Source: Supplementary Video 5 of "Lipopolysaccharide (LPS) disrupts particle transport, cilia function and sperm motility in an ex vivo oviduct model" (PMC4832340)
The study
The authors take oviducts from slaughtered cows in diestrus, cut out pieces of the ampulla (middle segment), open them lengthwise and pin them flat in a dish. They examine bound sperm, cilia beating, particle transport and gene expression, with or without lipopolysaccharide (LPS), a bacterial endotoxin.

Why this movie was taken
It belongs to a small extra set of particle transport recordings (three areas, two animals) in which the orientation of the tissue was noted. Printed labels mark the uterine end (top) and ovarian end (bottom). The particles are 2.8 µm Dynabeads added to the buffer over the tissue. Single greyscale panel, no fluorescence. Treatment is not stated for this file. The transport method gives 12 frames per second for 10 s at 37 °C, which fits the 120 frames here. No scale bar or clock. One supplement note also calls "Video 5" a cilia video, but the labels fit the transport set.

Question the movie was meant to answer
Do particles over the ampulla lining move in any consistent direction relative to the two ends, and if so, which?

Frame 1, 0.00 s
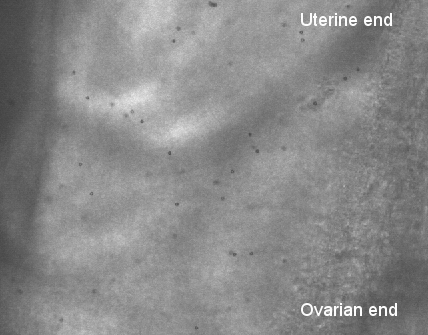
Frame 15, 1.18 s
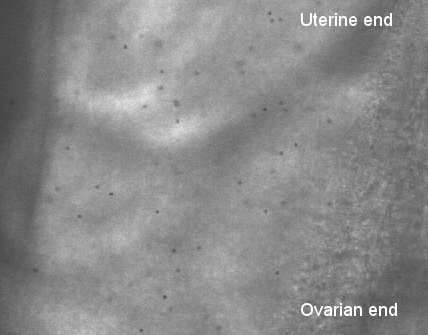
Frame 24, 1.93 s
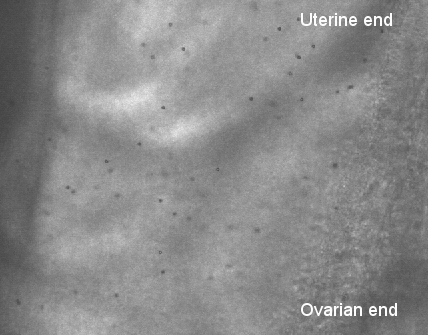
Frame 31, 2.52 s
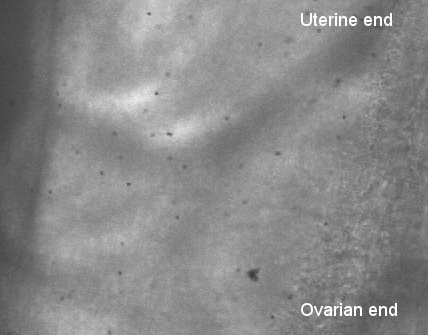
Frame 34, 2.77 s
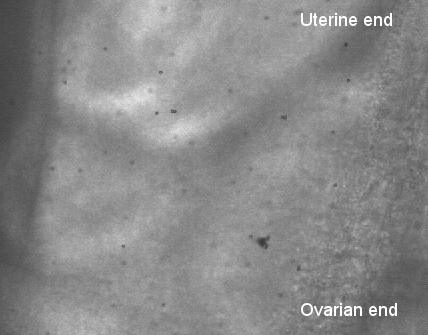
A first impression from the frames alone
Net transport and back-and-forth motion have opposite spatial gradients. Seen: beads beside the granular strip have the fastest mean uterus-directed motion but the smallest slowings, backswings and rebounds. Left and central-left fold beads have the slowest mean motion and the largest swings. This holds for the background pulsation and for the disturbance at 3.2-4.6 s. Known: oscillating bath flow is damped near a stationary wall, whereas cilia drive flow at the wall. Inference: two flows are superposed, a surface-driven mean stream strongest near the epithelium and a bath oscillation strongest away from it. If so, swing amplitude in each lane could serve as a rough gauge of bead height, and the speed gradient may reflect height rather than regional differences in ciliary activity.

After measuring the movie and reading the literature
Sloshing is weakest where beads drift fastest
In two recordings of opened cow oviduct, beads beside one tissue edge drifted fastest toward the uterus and took least part in a back-and-forth motion shared across the field, while beads in the middle drifted more slowly and took most part; at the opposite edge of one recording beads were both slow and steady.

What cannot be settled comes first: nothing in this set stops the cilia, measures bead height or vibrates the dish, so the causes below are inferred.

In Video 5 beads stream toward the uterine end with a shared jerkiness. The tissue stays still to about 0.1 pixel, so the jerks are in the fluid. I split each of 320 tracks into mean drift and gain on the shared fluctuation. Beside the granular strip 49 of 49 beads are faster and steadier than the movie medians; in mid-field 84 of 117 are slower and swing more. Overall rho is -0.60, the pattern survives a second linker and both halves of the movie, and a time-shift null does not reproduce it. Timing jitter or pulsing ciliary drive would make the fastest beads vary most, which is not seen.

The first reader's description fails at the left edge: 29 of 29 beads there are slow but low-swing. Swing is a hump peaking at x=176, not a left-right gradient, and its peak is not where drift is slowest. After local averages are removed, drift and swing even correlate positively in mid-field. The background motion slows beads without reversing them. Ringing after the bump has the same hump, 21 pixels in mid-field against 8 at the strip; the main reversal was not quantified.

Video 6 partly repeats this. Near its fold edge 29 of 34 beads are fast with low gain; mid-groove 49 of 87 are slow with high gain. But total fluctuation there is flat across lanes, so only the shared part falls at the edge, and beyond 160 pixels the relation vanishes. Videos 3 and 4 have few beads and opposite-signed, unreliable correlations.

The simplest account is a trough: a steady stream strongest beside one well-driven wall, plus an external push along the trough that is weak at both sides. The slow left side means nearness to tissue alone does not set drift. Bead height is a weaker account: focus does not predict drift, and gain adds almost nothing to drift once position is modelled flexibly. Height was not measured, so using swing as a height gauge is untested.

The source paper reports direction and mean speeds, with no such profile found. Fall-off of ciliary bead speed with distance is known in airway, and additive cilia and pressure flows in zebrafish. This is a modest new case of known fluid mechanics, useful mainly as a caution about averaging bead speeds.

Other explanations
Bead height above one floor, the reader's version (about 15% as main cause): right-hand texture is sharpest, so beads there may be nearer tissue; sharper beads at a given place have slightly higher gain (rho 0.19; size -0.13). Against: gain falls again at the left edge, and focus does not significantly predict mean speed (rho 0.10, p=0.07). Lateral distance and height are not fully separable, and focus is only a weak proxy.
Regional ciliary activity plus an unrelated channel oscillation (about 10%): the two profiles would be opposite only by local coincidence; the slow left side of Video 5 favours some of this.
Pulsing ciliary drive (about 2%): fluctuation should grow with mean speed; shared gain does the opposite.
Frame-timing jitter (about 1%): same objection.
Camera or tissue motion (<1%): tissue static.
Tracking artefact (about 2%): lane correlation, second linker and time-shift null argue against.
Muscle contraction as swing source: not excluded outside the field; frequencies are aliased at 12 fps.

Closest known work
Nearest opened: PMC5510807. Beads over nasal ciliated edges are fastest nearest the edge, with an essentially parabolic fall-off. Same: steady-stream gradient. Differs: airway cell clumps; no superposed oscillation in the passages read.
PMC6989091 (opened): zebrafish central canal; cilia force and pressure gradient add to give parabolic profiles, and muscle contractions add transient flow. Same: additive cilia and pressure flows in a channel. Differs: bidirectional flow; no mean-versus-swing comparison in the passages read.
PMC6659645 (opened): bovine tubal folds, beads tracked between folds with a 20x water objective. Differs: mean speeds only in the passages read.
PMC9495466 and PMC8056523 (opened) cite Siyahhan 2014 and Olstad 2019, whose titles suggest near-wall ciliary dominance and compartmentalized flow; neither was read and they may be closer.
Left as new: the pairing of opposite mean and shared-swing profiles across the field in opened oviduct, in two recordings.

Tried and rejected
First linker without a shared-fluctuation predictor lost beads in large swings. Lane correlation in frames 39-45 hit its limit. Phase lag: mostly within about 10 degrees but up to 24-41 degrees near 4.5-4.8 Hz in some lanes, and aliased. Focus as height proxy: weak or null. Strip flicker: quantised, uninformative. Video 3 and 4 tracking: too sparse. Symmetric two-wall stream: rejected for Video 5 because its left edge is slow. Videos 1, 2, 7, 8 (sperm, cilia) not opened. Needed but impossible here: immotile cilia, measured bead height, controlled vibration.

